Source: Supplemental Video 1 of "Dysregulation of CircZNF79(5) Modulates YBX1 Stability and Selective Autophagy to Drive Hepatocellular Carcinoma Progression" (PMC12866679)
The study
The authors silence or overexpress circZNF79(5) in human liver cancer cell lines and test how this affects cell behaviour and YBX1, a protein that binds the circular RNA.

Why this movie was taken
It belongs to the live-cell imaging part of the work on how YBX1 protein is handled in the cell. Huh7 cells express YBX1-GFP (expected green) and LC3-mCherry (expected red), a marker of autophagosomes. According to the text, circZNF79(5) was silenced in these cells. A third colour, magenta, is visible; the text also mentions lysosomes, so it may be a lysosome label, but the available text does not name the dye or assign the colours. Whether any drug was added for this movie is not stated. Single merged panel, one cell region in view. Scale bar 5 µm (printed). Frame interval and total duration are not given, and no clock is printed.

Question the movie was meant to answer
Where is YBX1 relative to LC3-marked structures and lysosomes in a living cell, and does its distribution or signal change over time?

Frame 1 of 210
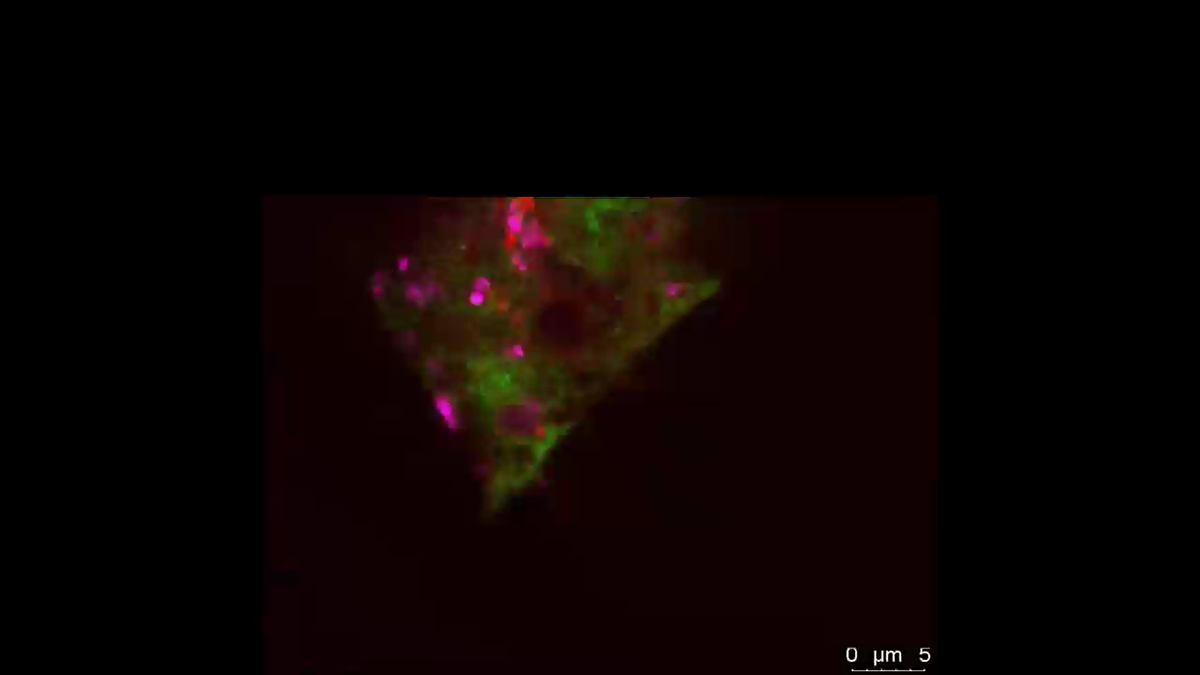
This is part of a Huh7 liver cancer cell, in which two routes for YBX1 can be compared: staying in the cytoplasm or being delivered to lysosomes. YBX1 binds RNA and is known to move between diffuse ribonucleoprotein complexes, granules and the nucleus. In autophagy, lipid-bound LC3 coats membranes that enclose cargo, and the closed autophagosomes then fuse with acidic lysosomes. With circZNF79(5) reportedly silenced, the movie asks whether YBX1 meets these compartments.

At the start, YBX1-GFP is mostly spread through the cytoplasm, with denser patches near the cell's tapered tip and edge and no clear concentration inside vesicles. LC3-mCherry has a weak diffuse pool and bright puncta, which crowd with third-label bodies in the deeper cytoplasm; if that label marks lysosomes, these are probably autolysosomes or closely docked organelles. Other labelled bodies lie out toward the periphery, and a swollen one about 3 µm wide near the tip has an LC3 spot at its border. A rounded zone of similar size excludes YBX1, perhaps a vacuole or lipid droplet; it seems small for a nucleus.

One frame cannot show flux, and because acid dims GFP while mCherry survives, weak YBX1 signal in lysosomes would not rule out delivery there.

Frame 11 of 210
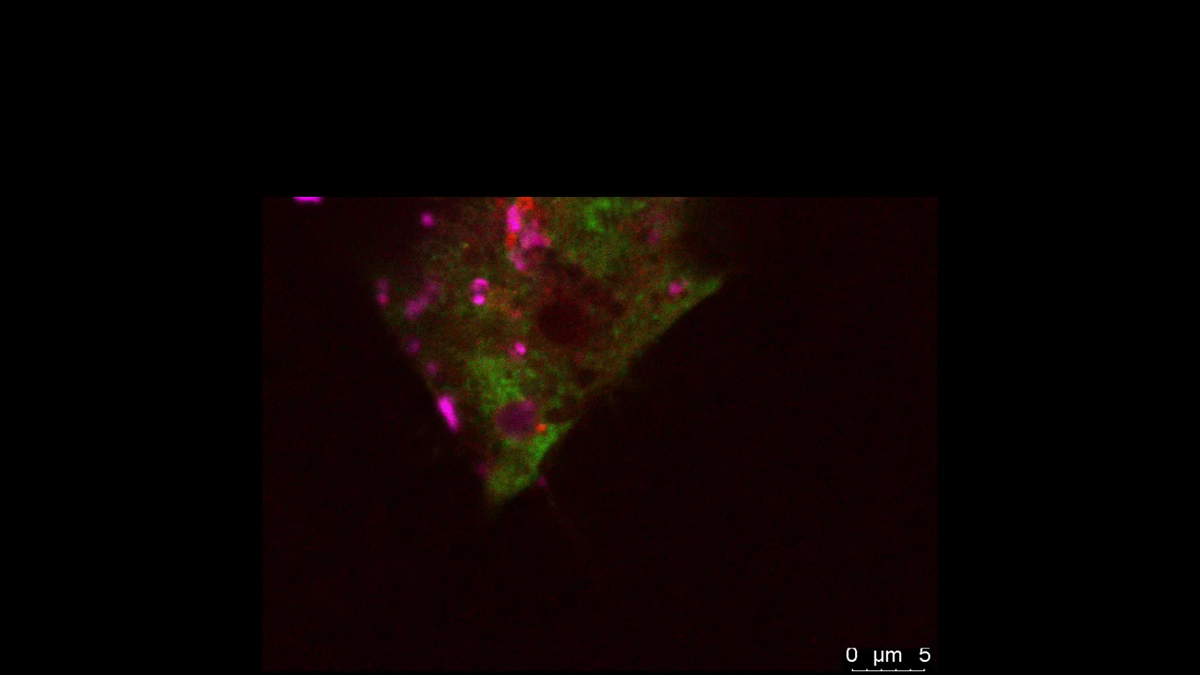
The labelled, probably lysosomal, bodies are moving while YBX1 stays in the cytoplasm around them. The structures hold their places at first, then shift together late in the interval, probably because a new time point begins there. A spot near the cell's side edge is gone and a similar one lies deeper in; it may have travelled, but the gap is too long to prove identity. The touching pair has turned, and one partner now looks like a cap around a dimmer centre. Short microtubule-based runs and drift through focus could both contribute.

The swollen body has become rounder, and its LC3 spot remains at the rim without spreading inside. This suggests stable contact, perhaps a docked autophagosome, rather than fusion. YBX1-GFP remains low within the body.

Small YBX1-free holes near the large one, resolved as compression blur clears, favour vacuoles or lipid droplets. Those in the tip have faded, perhaps by leaving focus.

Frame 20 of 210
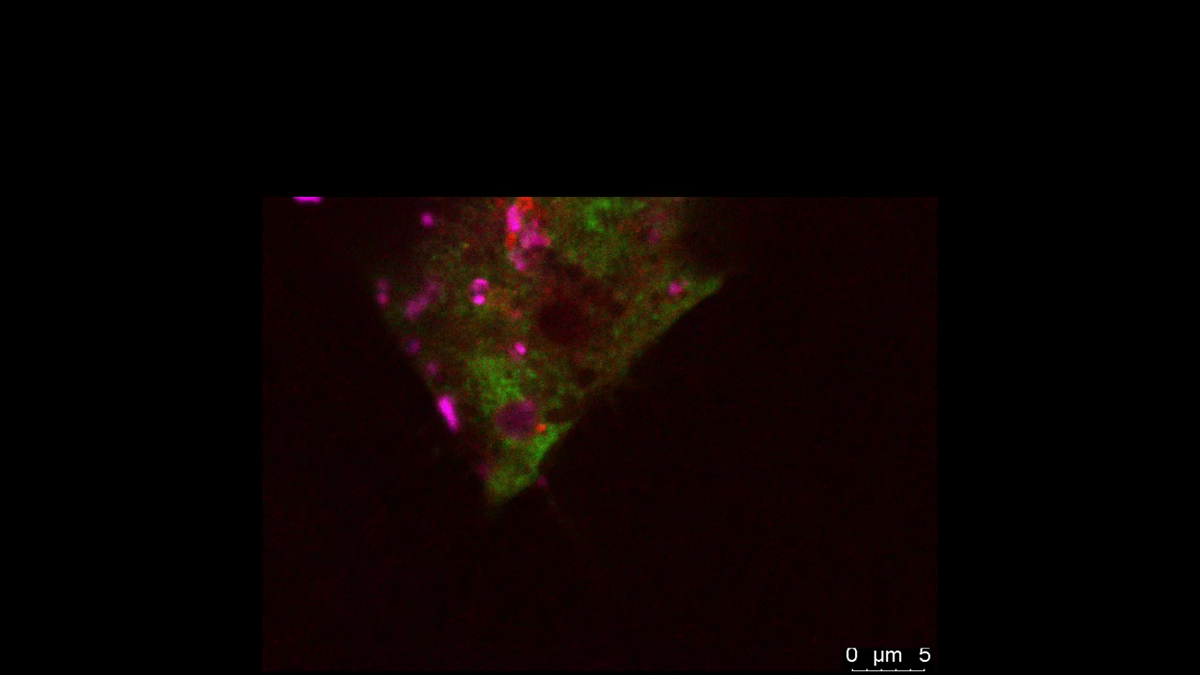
The cell shows no resolvable change over this interval: YBX1-GFP stays in the cytoplasm, the LC3 spot remains at the rim of the swollen body, and the labelled, probably lysosomal, bodies keep their positions and shapes. Even the fine YBX1 texture and the small YBX1-free holes persist, though diffusing protein and small organelles would normally shift a little between separate exposures. The movie is therefore probably holding one recorded time point, as the earlier abrupt, collective shift suggested.

This stillness says little about organelle transport or YBX1 turnover, and it does not strengthen the case for a lasting LC3 contact. That contact has probably been sampled at only two time points so far, so "stable" in the earlier note was too strong; docking without fusion remains possible, as does chance proximity.

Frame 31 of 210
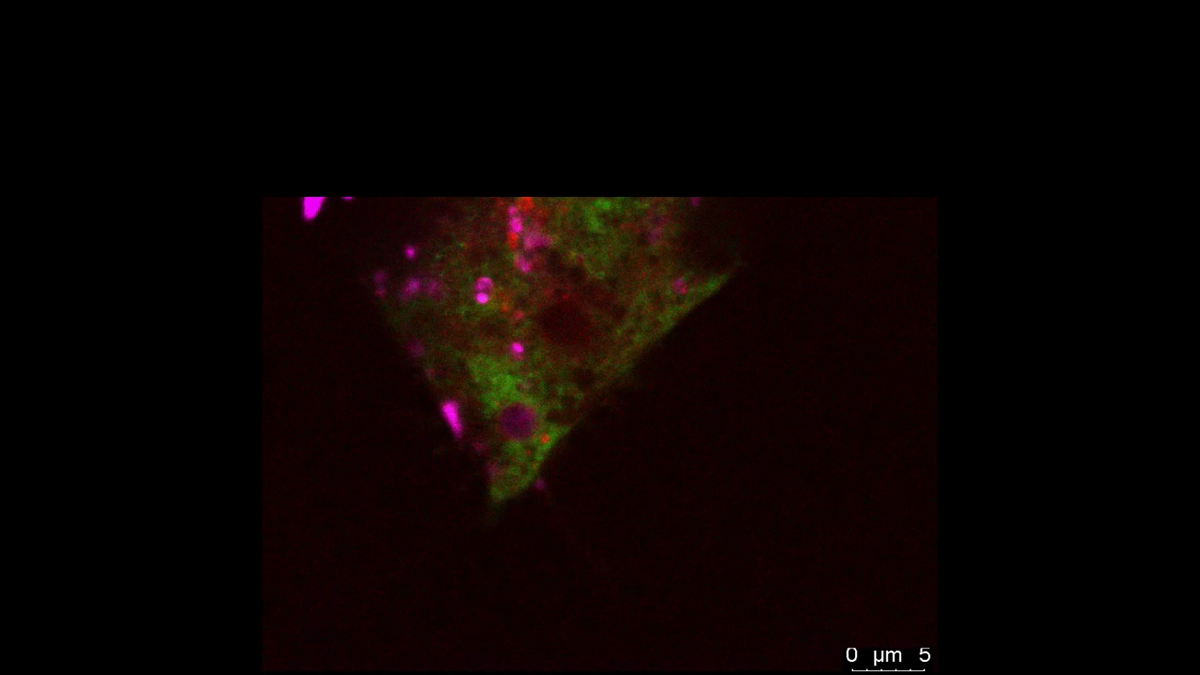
The LC3-positive structure leaves the swollen, probably lysosomal body without fusing visibly. LC3-mCherry first shifts around the body's rim, still touching it, then sits apart nearer the cell edge, with YBX1-containing cytoplasm between them. If this is one structure, the docked-autophagosome reading in earlier notes now looks less likely than a brief contact or chance proximity, although a tether outside the focal plane could remain. The body stays low in YBX1-GFP, and its slightly smaller outline could be only a change of focal section.

Other labelled bodies move individually. A small one near the side edge appears about 2.6 µm away early on, close to where a similar spot lay at the start, as a return run on microtubules might produce, while the touching pair stays together. An elongated body later resolves into two lobes side by side, which could be fission or two neighbours separating. Beyond the visible YBX1 cytoplasm, a strongly labelled body comes further into view; it may lie in a thin margin or in a neighbouring cell.

YBX1 remains mainly cytoplasmic, with no clear gathering at LC3 or labelled bodies. Quenching in acid still prevents ruling out delivery.

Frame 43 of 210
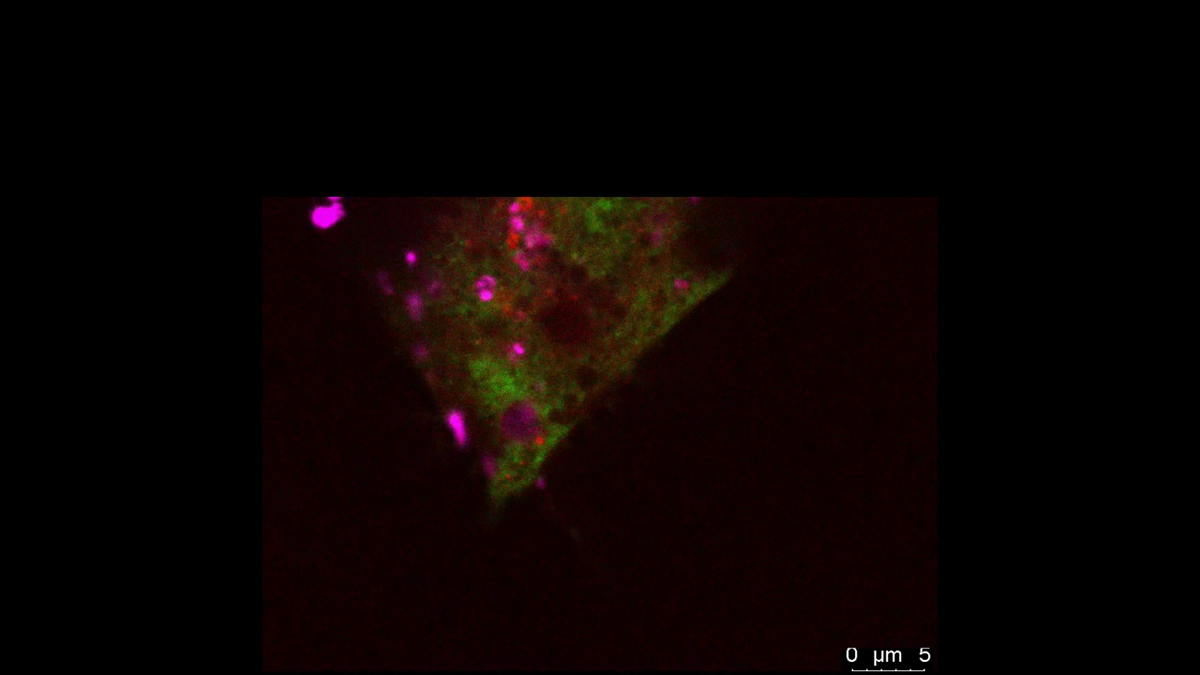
The LC3-positive structure is back against the rim of the swollen, probably lysosomal body, so its earlier separation was not a lasting departure. Both keep their places for most of the interval, then change in one step, probably a new time point: the LC3 spot shifts by less than half a micron and the body's outline widens slightly, closing the gap. LC3-mCherry stays a compact spot and does not spread inside, so there is still no sign of fusion. Repeated contact could reflect a loose tether, but crowding in the narrow tip or a change of focal section could also bring them together.

In the same step, one lobe of the body near the side edge elongates and the other dims. The upper partner of the touching pair looks more like a ring around a dim centre, which suggests label at its periphery. YBX1-GFP remains cytoplasmic, without visible enrichment at these bodies.

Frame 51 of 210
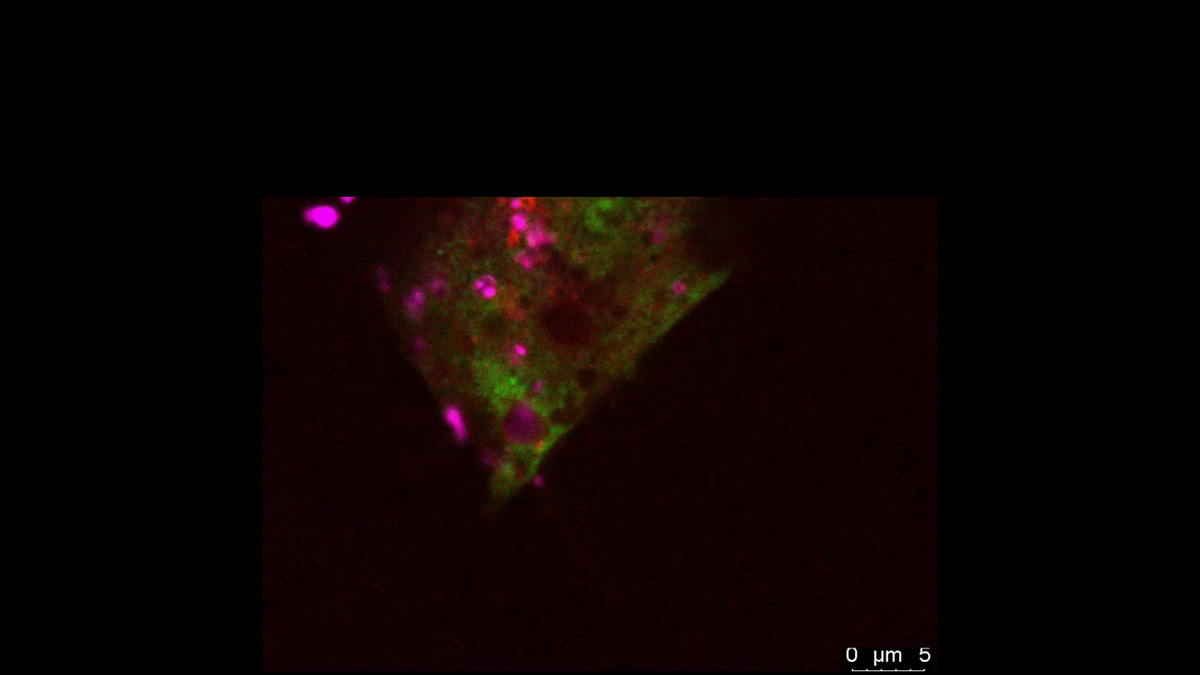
The swollen, probably lysosomal body changes shape while its LC3-positive neighbour stays at the rim. Its outline now tapers toward the cell interior, with stronger label in the narrowed end, and points at a small body about 1 µm away that was barely visible before and now carries clear label. Lysosomes elsewhere exchange content through brief contacts or tubules, so this could be an early contact or recent separation, but no bridge is visible and a focal shift could reveal both features.

LC3-mCherry at the rim is dimmer and overlaps more with YBX1-GFP. This might be YBX1 meeting an LC3 membrane, though the adjacent YBX1-rich cytoplasm would blend with it at this resolution. The body's interior remains low in YBX1, and loss of LC3 brightness alone does not show fusion.

The touching pair now resolves into at least three lobes, suggesting a cluster of vesicles rather than the two partners described earlier. Small LC3 puncta in the tip fade, probably by moving or leaving focus.

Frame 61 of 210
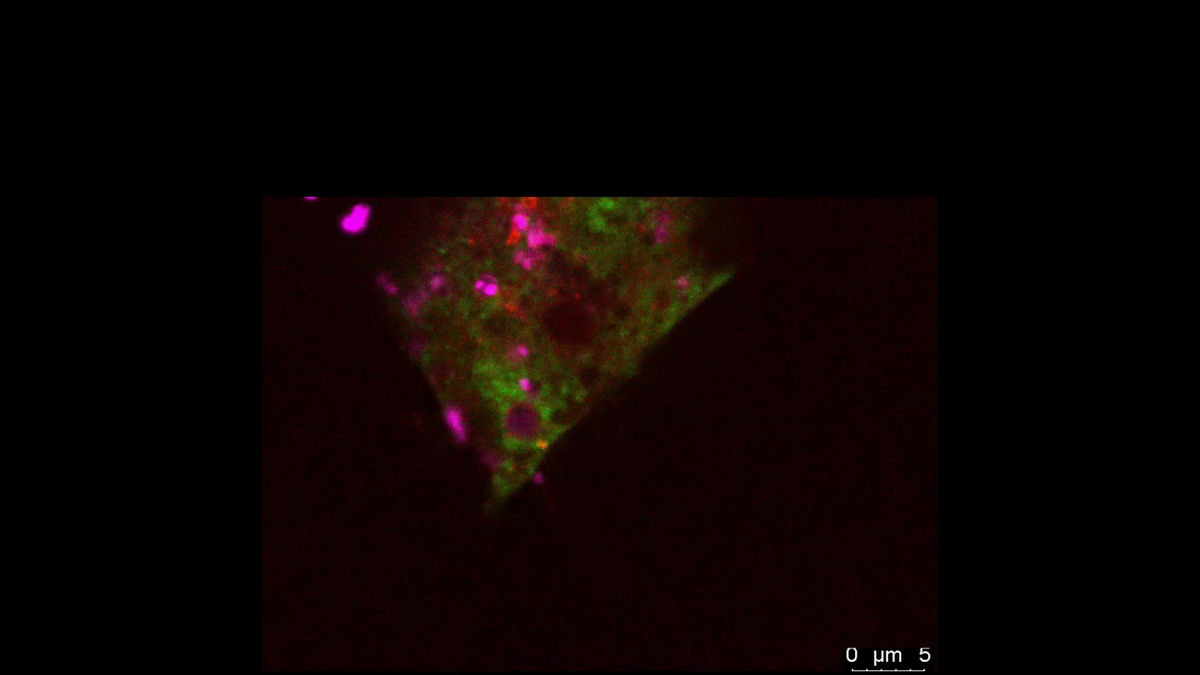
The swollen, probably lysosomal body rounds up and narrows from about 3 to 2.3 µm across, losing the tapered end and the stronger label in it in a single step that is probably a new time point. The body may have lost membrane by budding or tubulation, but a different focal section could look the same. On the side where the taper pointed, a compact, strongly labelled body now sits beside a faint one, about 1 µm from the swollen body. It could have separated from it or moved in from elsewhere. The faint body lies partly in the gap, where the label is about twice the cytoplasmic level, so a thin link between them is possible but not resolved.

The LC3 spot again parts from the body's rim, with YBX1-rich cytoplasm between them, so repeated approach without visible fusion fits best. The spot is brighter and overlaps YBX1-GFP more clearly, with YBX1 there above most of the cytoplasm around it, so it may carry YBX1, although it lies against the YBX1-rich cell edge. A faint LC3-mCherry rim around the swollen body, already present before, hints at LC3 on its membrane. Its interior remains low in YBX1.

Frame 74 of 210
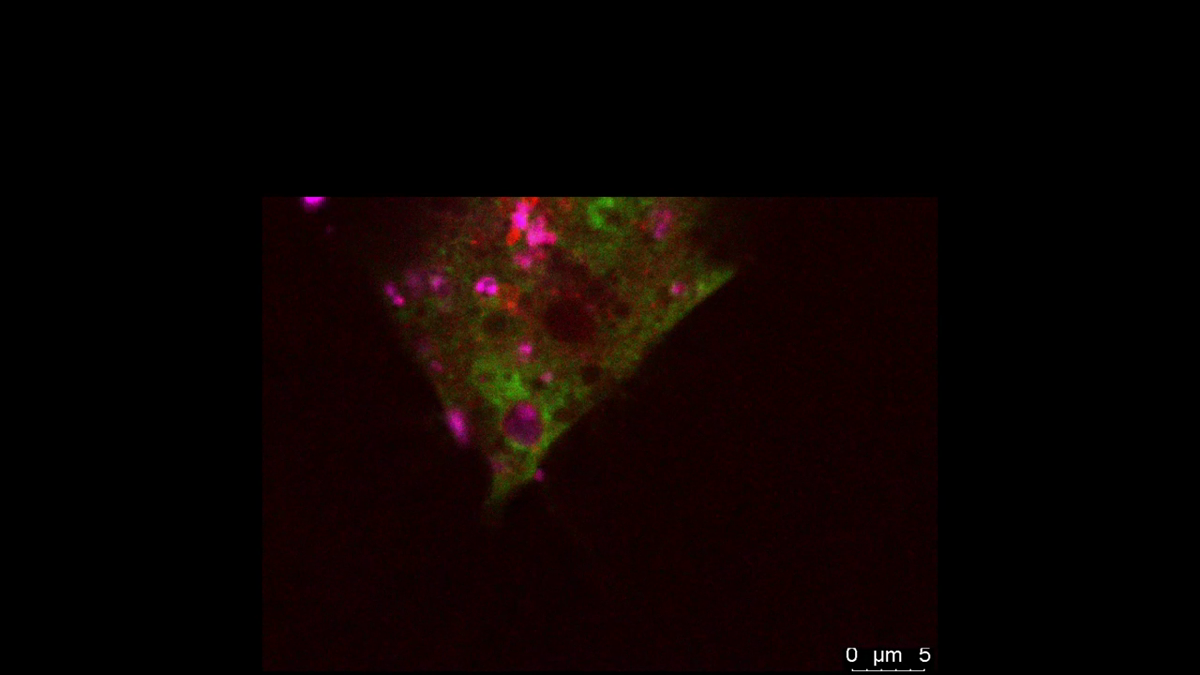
The swollen, probably lysosomal body again carries a strongly labelled patch on its interior-facing side, while the compact neighbour there disappears in the same single step, probably one new time point. Fusion could produce this, but the body held a similar strong zone on that side two time points ago, before the compact body was seen, so the patch may simply have come back into the focal section. The compact body could also be the dimmer body now about 1.5 µm away. The swollen body widens from about 2.3 to 2.8 µm, far more than so small a vesicle could add, which favours focus both here and in its earlier narrowing.

The LC3 spot that overlapped YBX1 dims to a faint trace near the rim, still in YBX1-rich cytoplasm. The LC3-mCherry outline of the body is a little stronger than before, which could mean LC3 on its membrane, but spot fusion was not seen. YBX1-GFP remains cytoplasmic and low inside, where acid quenching could hide delivery.

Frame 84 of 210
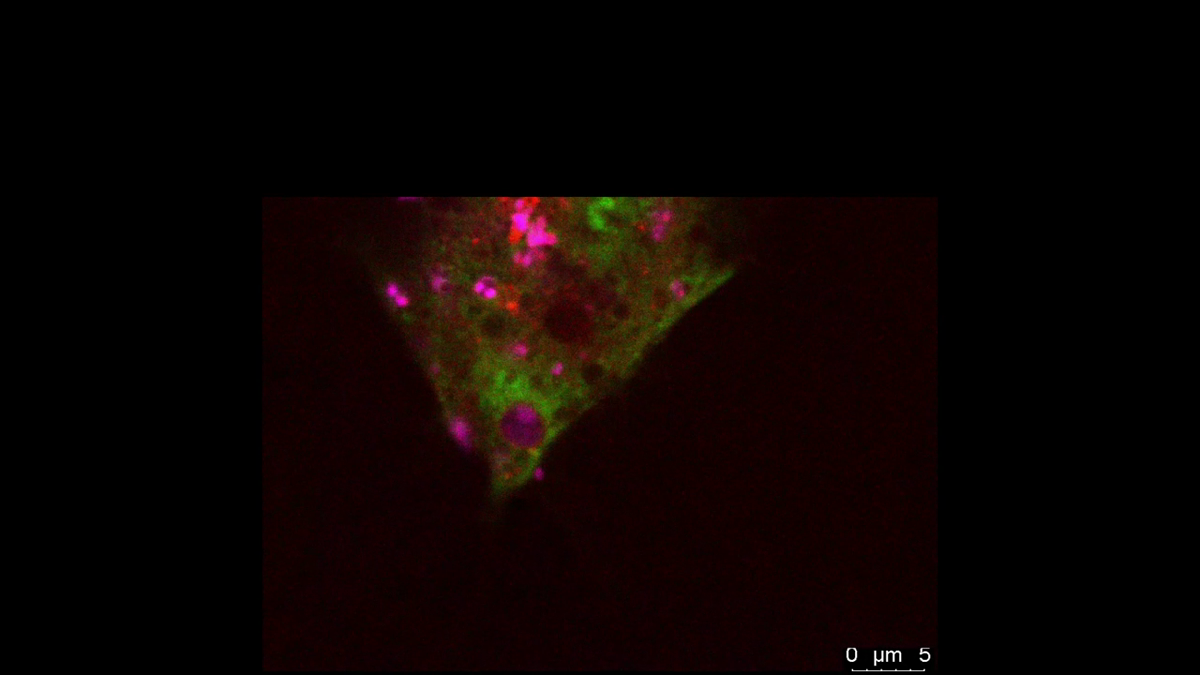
The swollen, probably lysosomal body keeps the strongly labelled patch on its interior-facing side through another single-step change, probably one new time point. The patch staying with the body supports material inside it or attached to it, rather than a vesicle passing above or below. It looks broader and softer, which could be contents spreading or a focal change. Fusion is still unproven, because the neighbour suggested earlier as the missing compact body is now more compact and strongly labelled, and lies about 1 µm farther away. The body itself is rounder and slightly wider, near 3 µm, so its size keeps varying without a clear trend.

LC3-mCherry still outlines the body, and the LC3 spot stays faint at the tip-facing rim, no brighter than at the last time point and still overlapping YBX1-GFP, so it was not lost in the earlier dimming. LC3 puncta also reappear in the tip.

YBX1 remains cytoplasmic, dense beside the body and low inside it. Deeper in, a curved YBX1-rich structure that has been there from the start is now about 3.4 times brighter than the cytoplasm next to it, up from about 2.5 times four time points ago. YBX1 may be gathering there, or the structure may be moving into the focal section; LC3 is not raised at it.

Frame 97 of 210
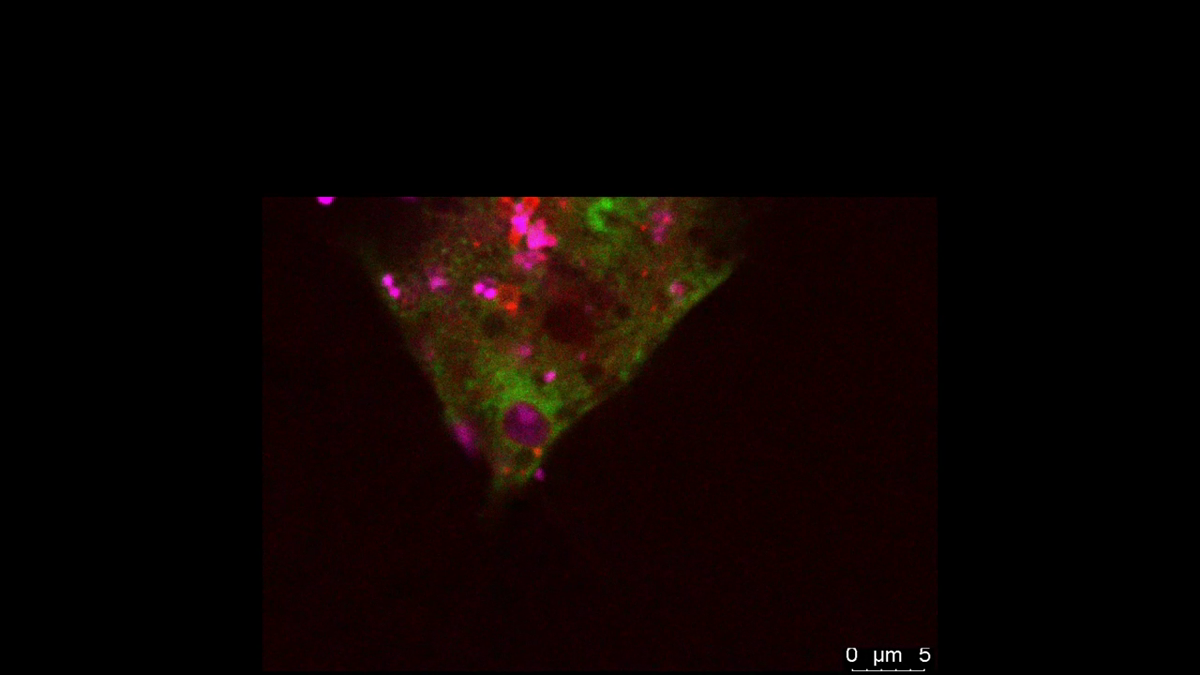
An LC3-positive structure deeper in the cytoplasm now shows a ring about 1.3 µm across, pressed against the labelled, probably lysosomal cluster. LC3-mCherry lay there before as a patch with a spot; in a single step, probably one new time point, it resolves into a rim around a dimmer centre. An autophagosome beside lysosomes would look like this, but so would LC3 on an existing vacuole. YBX1-GFP is not visibly enriched inside. Across the cell, the area occupied by bright LC3 grows by about two thirds, with little change in the diffuse pool, so LC3 may be collecting on membranes or more of these structures may have entered focus.

At the swollen body, the LC3 spot stays near the tip-facing rim but is brighter in LC3 and overlaps YBX1 less. This weakens the earlier suggestion that it carries YBX1: neighbouring cytoplasm may have supplied that signal, although acid quenching or a different spot could also explain the loss. The patch inside persists as a more compact zone, and the body becomes slightly oval.

The compact neighbour returns about 0.7 µm toward the body, and the pair at the cell edge shifts together away from the tip, consistent with short back-and-forth transport.

